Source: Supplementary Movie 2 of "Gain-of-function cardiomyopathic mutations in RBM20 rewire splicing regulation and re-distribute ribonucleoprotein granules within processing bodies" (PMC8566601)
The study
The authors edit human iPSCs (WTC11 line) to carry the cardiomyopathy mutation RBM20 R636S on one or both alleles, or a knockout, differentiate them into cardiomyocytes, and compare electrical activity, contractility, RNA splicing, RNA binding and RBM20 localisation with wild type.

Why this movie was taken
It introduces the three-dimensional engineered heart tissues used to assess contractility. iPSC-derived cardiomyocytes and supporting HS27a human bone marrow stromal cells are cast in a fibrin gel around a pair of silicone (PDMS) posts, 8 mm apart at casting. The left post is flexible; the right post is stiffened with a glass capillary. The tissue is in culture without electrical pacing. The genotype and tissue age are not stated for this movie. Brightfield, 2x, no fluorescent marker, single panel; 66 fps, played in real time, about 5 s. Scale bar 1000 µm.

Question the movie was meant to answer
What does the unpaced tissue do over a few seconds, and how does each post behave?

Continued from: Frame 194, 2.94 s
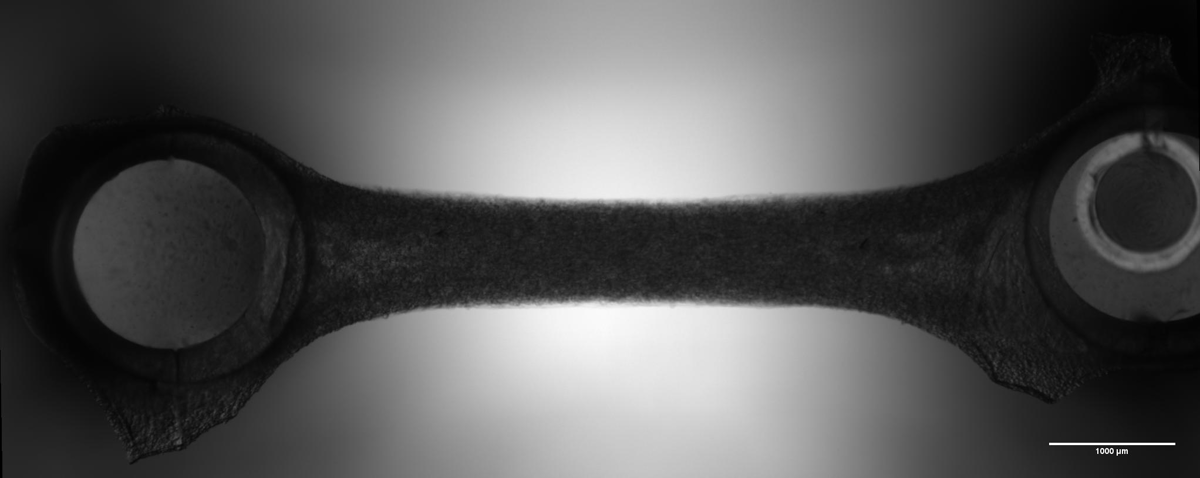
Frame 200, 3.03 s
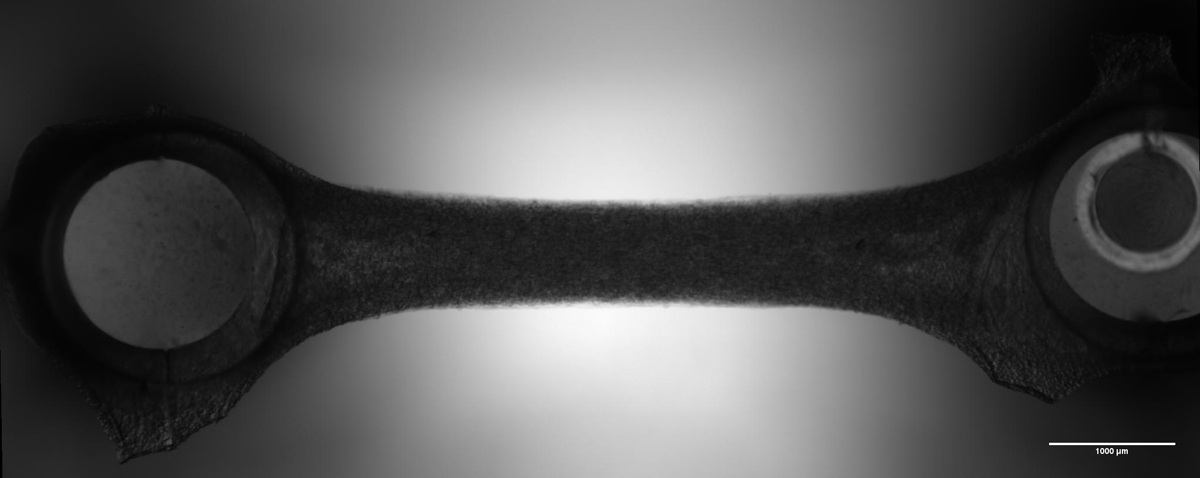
The third beat is already relaxing, with the cardiomyocytes shedding more than half of their force. The flexible post leaves its innermost position just after 2.94 s and swings outward with its collar by nearly 80 µm, leaving about 60 µm of deflection. The stiffened post stays still.

The muscle beside the anchored post again lets go first: it keeps only about a tenth of its peak shortening, while the flexible end still holds more than half. The contraction and relaxation order thus persists through a third beat, whether it comes from an impulse starting toward the anchored end or from a fixed difference in the muscle.

By the clock the twitch peaks about 0.25 s after onset and recoils at about 1.2 mm/s, twice the earlier speed. Slowed by exactly two, however, its course so far overlays the first beat's. Faster SERCA uptake would mainly quicken relaxation, and faster cross-bridges would probably alter the peak; neither would rescale rise and fall alike. The change in frame spacing explains it without any change in the muscle.

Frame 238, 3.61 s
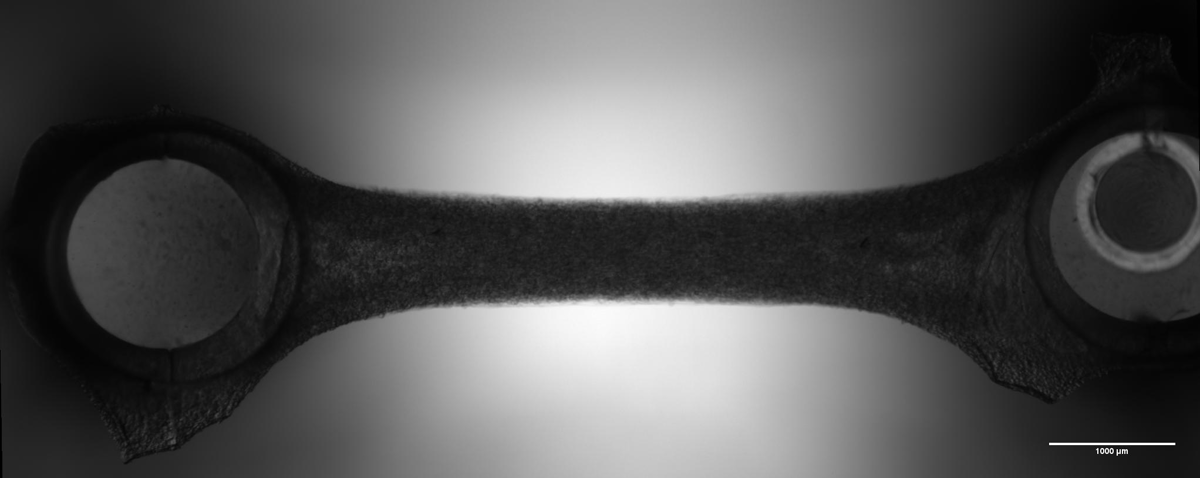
The tissue finishes relaxing, rests and starts a fourth unpaced beat. The flexible post gives back most of its remaining 60 µm by 3.12 s and stays near rest until about 3.47 s. It then swings inward to nearly 90 µm by 3.61 s, at up to about 0.9 mm/s, and is still short of the usual peak. The stiffened post stays still. The muscle beside the anchored post again leads, shortened by 2.5% when the flexible end has managed about 1%.

The third beat reached this deflection about 0.76 s earlier. That is half the first cycle by the clock, and rise, relaxation and pause are all halved with it, which fits the doubled frame spacing since 2.35 s. In equal time units the cycles are the same to within about 1%, so the cardiomyocytes are keeping an even rhythm rather than accelerating. Pacemaker-like cells are probably drifting to threshold at regular intervals, and no outside stimulus is needed to explain the series. The diastolic position is unchanged, so the tissue recovers fully before firing again.

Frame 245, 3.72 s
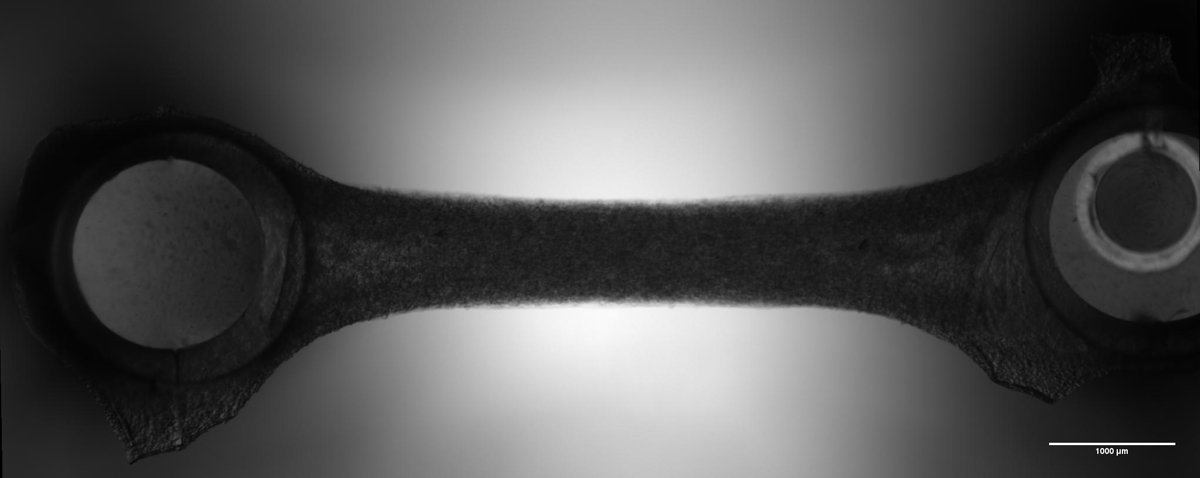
The fourth beat has just reached its peak, with the cardiomyocytes making the same force as in earlier beats. The flexible post is drawn in by about another 50 µm, to 136 µm from rest at 3.70 s, and by 3.72 s has slipped back by only about 3 µm, while the stiffened post stays still. Cross-bridge recruitment along the whole strip is therefore close to balance with detachment against the bent post.

That balance is an average. The muscle beside the anchored post has already begun to lengthen, while the flexible end is still near its own maximum, so force holds steady for a moment as the first region hands over to the last.

The peak deflection has not varied measurably over four beats. Since the faster clock time of this rise follows from the frame spacing, equal force here cannot be read as a flat force-frequency response; the beats are evenly spaced and the tissue has not been tested at another rate. What the constancy does suggest is that calcium release and cross-bridge recruitment are highly reproducible from one spontaneous beat to the next.

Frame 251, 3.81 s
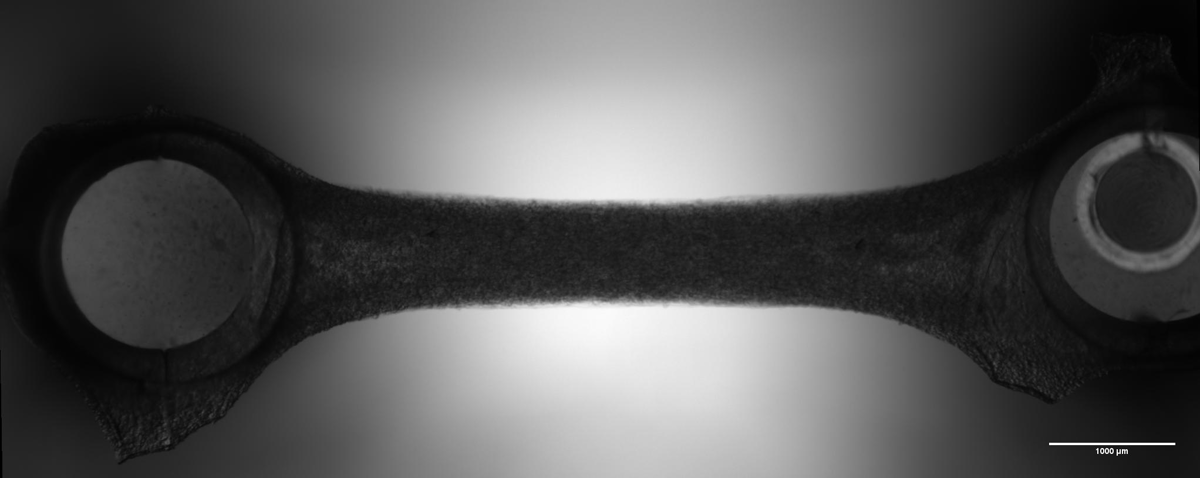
The fourth beat has turned into relaxation, and the cardiomyocytes are losing force on the same course as in the third beat. The flexible post and its collar swing outward by nearly 90 µm, at up to about 1.2 mm/s, leaving about 45 µm of deflection. The stiffened post stays still.

The muscle beside the anchored post is almost back to its resting length, while the flexible end keeps about two fifths of its shortening. The last of the force is therefore borne mainly by muscle away from the anchored post, and the middle of the strip is already near its resting place while the flexible post is not.

Relaxation repeats after about 0.76 s, the same cycle as the rise. It takes half the clock time of the first beat's, as the rise did, and this uniform scaling again points to frame spacing rather than to faster calcium removal by SERCA, which would mainly hasten relaxation. Cross-bridges are detaching on schedule after an undiminished peak, with no sign of fatigue.

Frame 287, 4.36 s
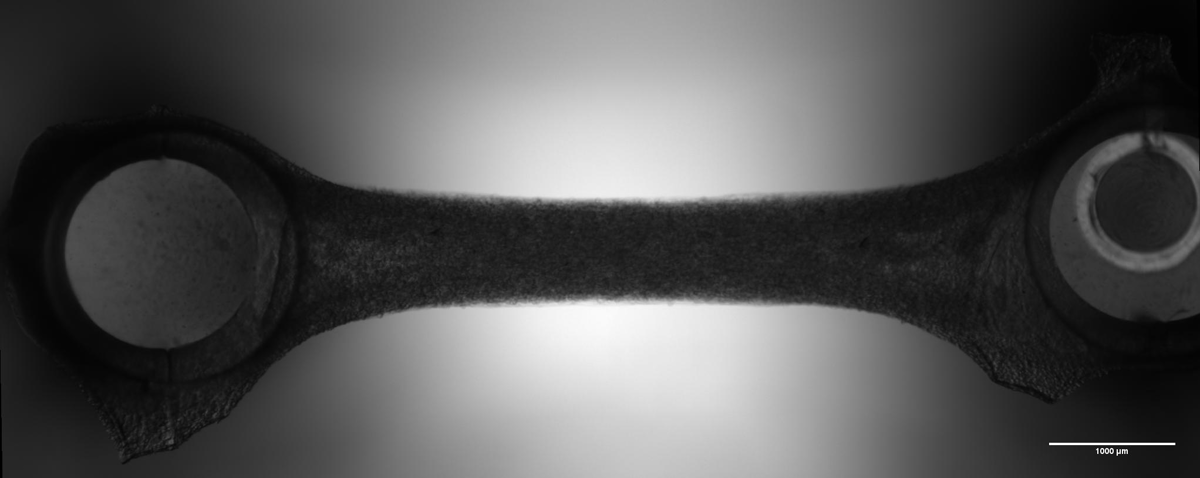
The tissue completes its fourth beat, rests and fires a fifth, so the unpaced rhythm is steady. The flexible post returns to its resting position by about 3.90 s and holds there until about 4.24 s. By 4.36 s it has been pulled inward by roughly 70 µm and is still short of the usual peak, while the stiffened post stays still. The muscle beside the anchored post again shortens well ahead of the flexible end.

Beat four passed this deflection about 0.76 s earlier, matching the previous cycle to within about 1%. With the doubled frame spacing after 2.35 s taken into account, all four intervals agree this closely: 1.5 s between the first two beats, the mixed 1.1 s next, then 0.76 s twice. Pacemaker-like cells are therefore probably reaching threshold at very regular intervals, and the apparent acceleration is not physiological. The absolute rate, about 40 or 80 beats per minute, stays uncertain because the movie does not show which spacing is real.

The return to the same diastolic position again argues against incomplete relaxation or contracture.

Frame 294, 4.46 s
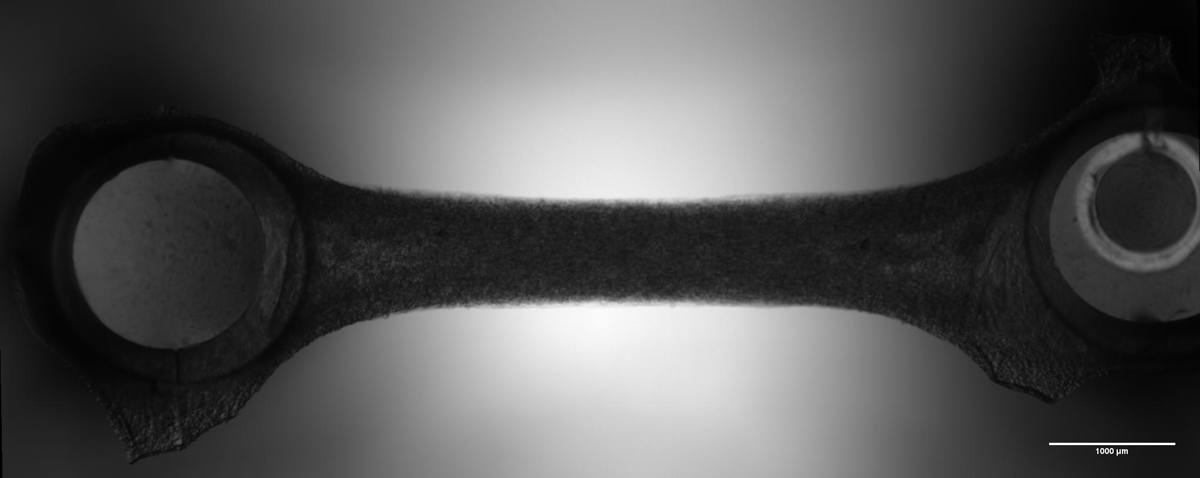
The fifth beat has reached its peak, and the cardiomyocytes are again making about the same force as in every earlier beat. The flexible post is drawn in by roughly 65 µm more, to 136 µm from rest. Most of this comes by 4.42 s, at around 0.85 mm/s; the post then slows and almost stops by 4.46 s, without a clear reversal. The stiffened post stays still.

Beat four reached this point about 0.76 s earlier, so the peak keeps the same cycle as the rise, supporting a steady rhythm.

Five closely matched peaks now make strong alternans unlikely over this short run. They suggest that each impulse recruits a similar share of the muscle, probably through reliable gap-junction coupling, with similar calcium release. Because each beat starts from the same diastolic length, preload is also similar, so length-dependent (Frank-Starling) changes in force are not expected. Relaxation of this beat is still to come.

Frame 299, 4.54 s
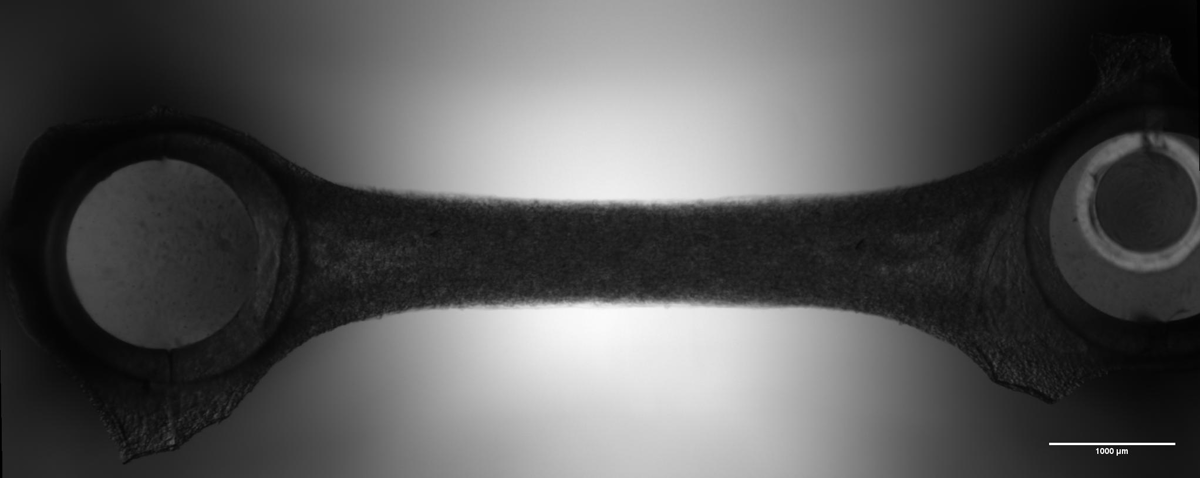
The fifth beat has passed its peak, and the cardiomyocytes are now losing force. The flexible post stays within a few micrometres of its innermost position until about 4.48 s, then swings outward with increasing speed, reaching about 1.2 mm/s. It gives back roughly 55 µm, leaving about 80 µm of deflection, while the stiffened post stays still.

Beat four began its recoil about 0.76 s earlier, so the start of relaxation keeps the same cycle as rise and peak. The delay between activation and switch-off is therefore consistent across these beats, probably because calcium release and removal follow each impulse with similar timing, although calcium is unseen.

The muscle beside the anchored post again relaxes first, down to less than a quarter of its peak shortening while the flexible end keeps more than three quarters. The accelerating start therefore reflects regions joining in one after another, as well as cross-bridges detaching faster than new ones form. The collar moves with the post, so this is falling force rather than slippage. The recoil is not finished, so return to the diastolic position remains to be seen.

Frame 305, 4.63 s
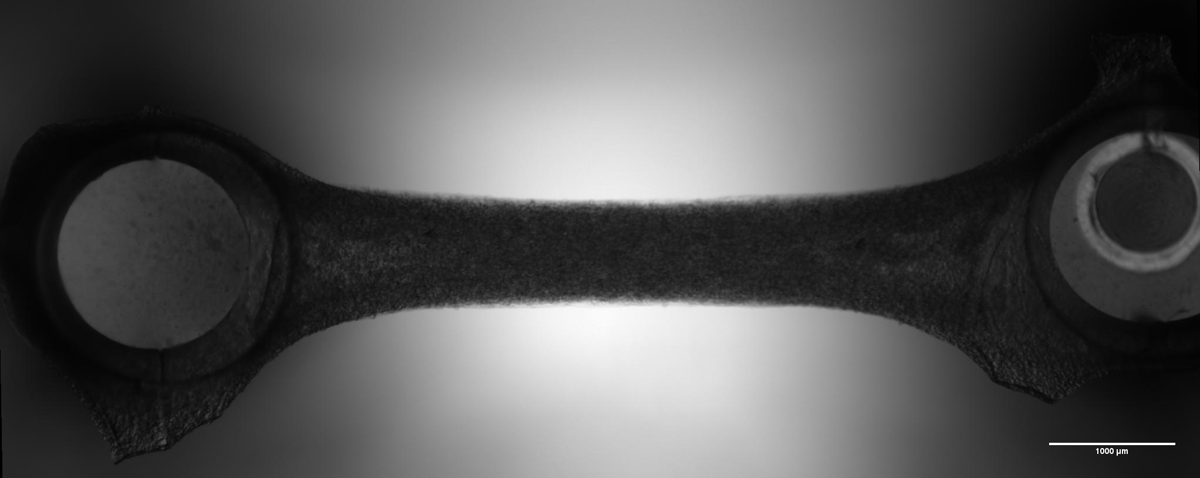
The tissue has almost finished relaxing from its fifth beat, and the cardiomyocytes now hold only a small remnant of their force. The flexible post and its collar swing outward together by about 70 µm, leaving roughly 10 µm of deflection. The post moves fastest at first, at around 1.2 mm/s, slows by about 4.59 s and is only creeping by 4.63 s. The stiffened post stays still.

Most thin filaments have therefore probably switched off, as SERCA and the sodium-calcium exchanger lower calcium. In isolated cardiac myofibrils, relaxation speeds up once a few sarcomeres give way and lengthen (PMC7932984). Something similar may have contributed to the fast phase here, though sarcomeres are not resolved, and the staggered release of different regions also shapes it.

Beat five shows the same fast-then-slow recoil as beat four, on the same cycle of about 0.76 s, which extends the steady rhythm to late relaxation. The last few micrometres of return remain to be seen.

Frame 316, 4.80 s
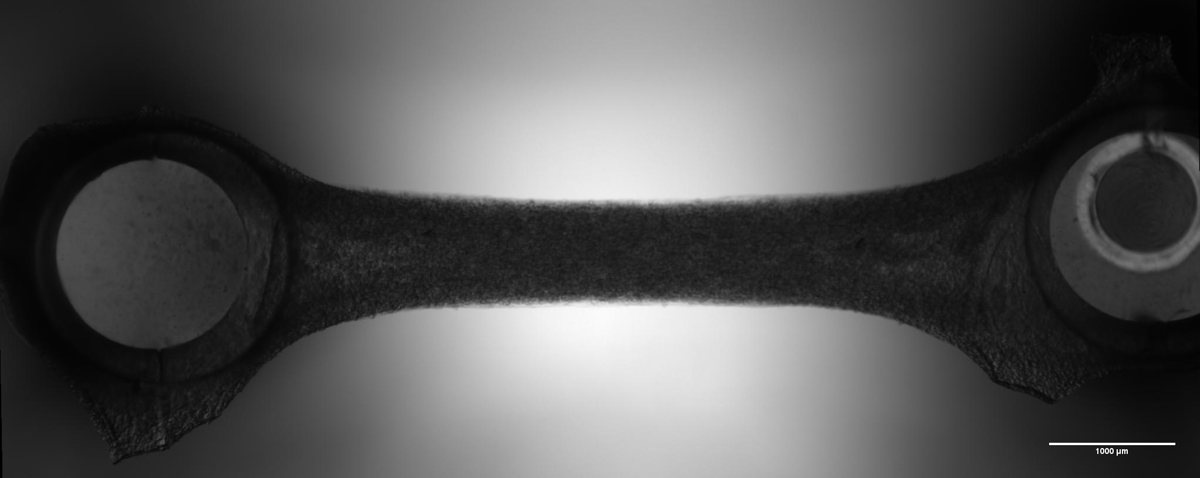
The tissue has finished its fifth beat and is back in diastole, with almost no active force left on the flexible post. The post gives back its last 10 µm or so, mostly by about 4.7 s, then stays near its original resting position through 4.80 s, while the stiffened post stays still. This slow tail probably reflects the last cross-bridges detaching and viscous drag from the matrix.

Five contractions have left no measurable residual shortening, so the cardiomyocytes are probably lowering calcium enough between beats to switch off most thin filaments, although a small constant diastolic tone would go unseen. The collar still sits in place around the post, so the attachment has held.

The quiet pause fits the steady rhythm: at a cycle of about 0.76 s, a sixth beat is not due until roughly 5.0 s. Pacemaker-like cells may already be drifting toward threshold, but no new contraction has begun.

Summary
The engineered heart tissue works as a self-exciting muscle strip. Its cardiomyocytes pull through a continuous tissue, and the flexible post turns their force into visible bending, then helps re-stretch them. The tissue starts near diastolic rest and completes five unpaced twitches, beginning at about 0.0, 1.5, 2.7, 3.5 and 4.2 s. Each draws the flexible post in by 136 µm, roughly 1.7% of strip length, and peaks near 0.46, 2.00, 2.94, 3.70 and 4.46 s. Within each twitch the muscle beside the anchored post shortens and relaxes first, and the flexible end last. The tissue returns to the same resting position each time and is quiet at 4.80 s.

Pacemaker-like cells probably start each beat, gap junctions spread it, calcium release recruits cross-bridges, and SERCA helps end it; none of this is visible directly. The first two beats take exactly twice as long as the last three. The switch falls within the relaxation of beat two, at about 2.35 s, so it is a change in frame spacing, and the rhythm is steady.

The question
The movie answers this clearly for behaviour and partly for rate. The unpaced tissue beats spontaneously and regularly, with five complete contractions and full relaxation between them. The flexible post bends inward with each beat and springs back: it is at rest at 0.00, 1.34 and 4.80 s, displaced at 2.83 s while force rises, and still displaced at 3.81 s while force falls. The stiffened post shows no measurable movement with the beats, so it acts as the anchor and shortening appears at the flexible end. Deflection reports relative force; absolute force needs the post's stiffness. Apparent cycles of 1.5, 1.1 and 0.76 s become equal to within about 1% once the spacing change is allowed for, leaving the rate at about 40 or 80 beats per minute. Nothing here bears on genotype.

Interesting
1. The apparent doubling of rate is not biological. Every part of the twitch scales by a factor of two without any change in peak, and the change occurs between two frames of one relaxation. I am confident of this, less so of which half is real time. A different tissue of this study, paced at 2 Hz, has a twitch lasting about 0.19 s at half height; the late beats here last about 0.20 s and the early ones 0.39 s. This leans toward 80 beats per minute, but twitch length varies with tissue and rate. Original camera timestamps would decide.

2. Peak deflection stays constant to within measurement, and no residual shortening accumulates. This suggests very reproducible calcium release and removal, with no strong alternans. I am fairly confident over five beats, but because the rate never changed this says nothing about force-frequency behaviour. Pacing at several rates with calcium imaging would test it, and caffeine-evoked release would measure stored calcium.

3. Shortening passes along the strip from the anchored end to the flexible end in all five beats, with half-maximal shortening delayed by about 0.07 or 0.14 s over 4 mm, depending on the true frame spacing. An impulse starting toward the anchored post would explain it, but the implied 3 to 6 cm/s is slow beside the roughly 25 cm/s measured by optical mapping in other engineered cardiac tissue (PMC5705709). Regional differences in thickness, stiffness or strength could add to the delay. I am confident of the order and unsure of the cause. Voltage mapping, before and after gap-junction block, and point pacing from the flexible end would separate them: an electrical wave should reverse, a mechanical lag should not.

